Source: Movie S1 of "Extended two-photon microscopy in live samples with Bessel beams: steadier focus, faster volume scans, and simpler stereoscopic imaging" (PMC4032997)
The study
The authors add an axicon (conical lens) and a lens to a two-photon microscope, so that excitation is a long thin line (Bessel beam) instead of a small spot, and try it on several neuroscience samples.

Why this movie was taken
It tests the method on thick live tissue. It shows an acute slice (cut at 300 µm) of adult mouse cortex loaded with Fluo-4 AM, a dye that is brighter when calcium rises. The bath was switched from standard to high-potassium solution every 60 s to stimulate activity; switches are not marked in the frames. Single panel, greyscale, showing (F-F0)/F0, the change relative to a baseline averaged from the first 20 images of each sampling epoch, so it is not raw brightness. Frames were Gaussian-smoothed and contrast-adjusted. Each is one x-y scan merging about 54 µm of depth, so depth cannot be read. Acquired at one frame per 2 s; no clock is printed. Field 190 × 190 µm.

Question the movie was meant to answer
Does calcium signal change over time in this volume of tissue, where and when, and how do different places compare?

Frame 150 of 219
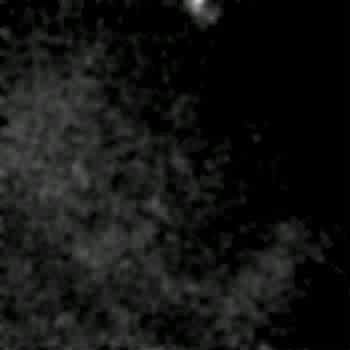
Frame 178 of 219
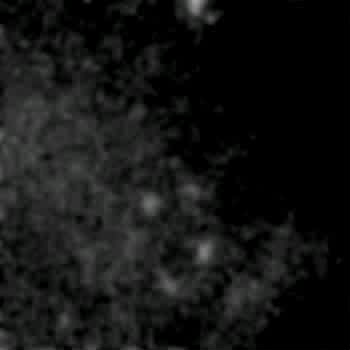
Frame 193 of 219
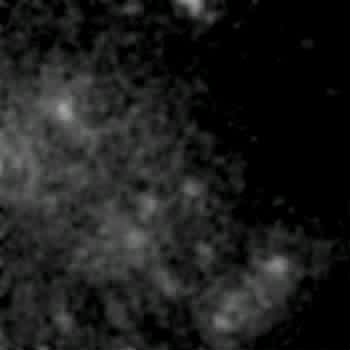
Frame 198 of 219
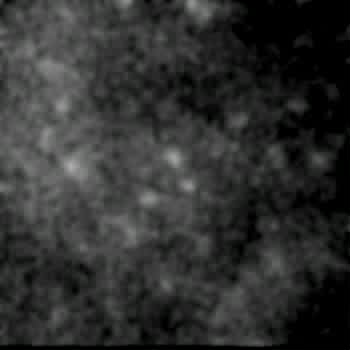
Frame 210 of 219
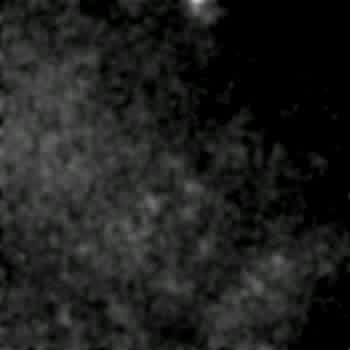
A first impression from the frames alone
A sparse, cell-only prelude, almost without neuropil, before the second broad rise. From about 308 to 348 s separate sites become active while the surrounding diffuse signal stays near its pre-episode level (frames 156, 162, 169, 175, 178). Several stay up for 20-40 s. In episode 1 cells and neuropil rose almost together. Cells and neuropil are therefore separable responses: perhaps slow astrocyte store release first, with neuronal processes joining later. Astrocyte activity preparing or triggering the later network event is an attractive but unproven idea; weak early potassium exposure reaching only the most sensitive cells would look the same.

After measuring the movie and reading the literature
Scattered cells light up without surrounding tissue
In one potassium-stimulated mouse brain slice, eight of 17 examined cell-sized spots raised their calcium one after another while the tissue between them did not rise with them, unlike the first tissue-wide response; why, and in which cell type, could not be tested.

The decisive tests of cause (glial marker, tetrodotoxin, store-release block, logged bath switches) cannot be run on this movie. What follows is one slice and one episode.

Seen: between two tissue-wide calcium rises, cells become active while the tissue between them does not. Eight of 17 listed sites exceed every quiet-period null (28-70 against at most 20). They start between frames 156 and 175 and stay above half height for 12-54 s. A list built only from episode 1 gives 6 of 23 by a stricter cut. The first reader's count of seven is close.

The contrast with neuropil is the strongest result. At the same cell-specific rise, the ring 13-20 um away changed by -4 to +8 in the prelude and by +28 to +96 in episode 1: lower in 8 of 8 sites, after drift correction. In episode 1 neuropil left baseline by frame 78, before the first cell at 80. Cell and neuropil signals are therefore separable here.

Limits: diffuse signal is near its level just before the prelude, but remains above the rest level before episode 1 (27.6 against 16.1). The tissue 7-12 um from each cell rises by 6-20, and neuropil creeps up after about frame 175. The upper-right third is clipped.

Untested: cell type and mechanism. Fluo-4 AM in slices mainly reports slow glial transients, but similar transients occur in putative neurons. Prelude amplitude goes with early activity in episode 1 (rho 0.50, 23 sites), which suits a sensitive subset, weak potassium exposure, or merely better-visible sites. Onset order did not repeat (rho -0.09, n=7).

The trigger idea is not supported, but one event cannot exclude it. Tissue around prelude sites joined the broad rise no sooner than around others (p 0.75), and an earlier bout at site 6, itself with a small local ring rise, had no prompt sequel. Against my doubt, 4 of 8 prelude sites were still raised at frames 186-188, and the surroundings of P were among the earliest to rise.

The source paper already plots these transients: Fig. 7B shows them in 7 of 11 cells, and the text calls them one of three main peaks and infers synchronized inputs. It shows no neuropil trace and does not discuss glia or neuropil for this experiment. The nearest outside study reports uncorrelated astrocyte transients before seizure-like onset; early astrocyte involvement has also been argued. What is left as new is the measured lack of neuropil rise beside already published traces: a modest case of a known kind.

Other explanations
1) Weak, early or residual K+ reaching only sensitive cells of either type: about 0.22. For: early episode-1 responders over-represented; neuropil creep after 175. Against: staggered, self-limited pulses. Switch times are unmarked, so it cannot be tested; it overlaps with the leading explanation.
2) Prelude cells prepare or trigger the broad rise: about 0.1; not supported but not excluded. Against: local neuropil half-rise is no earlier around prelude sites (frames 191-195, 8 sites) than around others (191-198, 8 of 9 sites with a measurable rise; p 0.75), nor nearer to six of them (194.1 within 15 px, 193.2 at 50-80 px); stronger prelude does not give a larger second response (rho -0.36, p 0.09); site 6's bout was followed by no broad rise until frame 78. For: 4 of 8 sites (1, 7, 4, 3) are still +29 to +34 at 186-188, just before the rise; the ring at P is among the earliest (191) and site 3 itself half-rises at 189. One event cannot decide it.
3) Sparse neuronal somata with neuropil too weak to see in a 54 um projection: about 0.15. Against: long transients, glia-biased dye. Not excluded.
4) Artefact (drift, clipping, halo): about 0.03. Sites start separately, drift-corrected result stands, and the authors' ROI traces show the same events.

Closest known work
Nearest: PMC4032997 (opened; source) plots the same transients. Left as new: only the measured absence of neuropil rise beside them (8 of 8 sites, one slice).
Nearest outside the source: PMC4471369 (opened): Fluo-4 slices, spontaneous astrocyte transients uncorrelated with field activity, synchronisation only after seizure-like onset. Similar in pattern; differs in having SR101 identity and field potential, low Mg2+, hippocampus.
PMC11727817 (opened): Fluo-4 AM in slices favours slow, large glial signals; hippocampus, no high K+.
PMC3893197 (opened): slow, TTX-resistant, store-dependent transients in both putative neurons and astrocytes of striatum; other dye, no K+.
PMC2854117 (opened): early astrocyte activation about 4.8 s before ictal spread, and evidence that it helps; the trigger idea is already in print.
PMC387267 (search abstract only): Fluo-4 astrocyte surges in rat cortex in vivo.

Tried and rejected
Onset order conserved between episodes: no (rho -0.09, n=7). Prelude predicts or suppresses the second response: not clear (rho -0.36, p 0.09; group medians 0.31 vs 0.33, p 0.61). Broad rise earlier near prelude sites: no difference (p 0.75). My first draft said the broad rise starts elsewhere; a check does not support this, as P's surroundings are among the earliest and 4 of 8 sites are still raised, so it is withdrawn. Drift artefact: drift found, corrected, result stands. Neuropil change hidden by decay: fit leaves -5 to +6 grey levels, positive after 175.

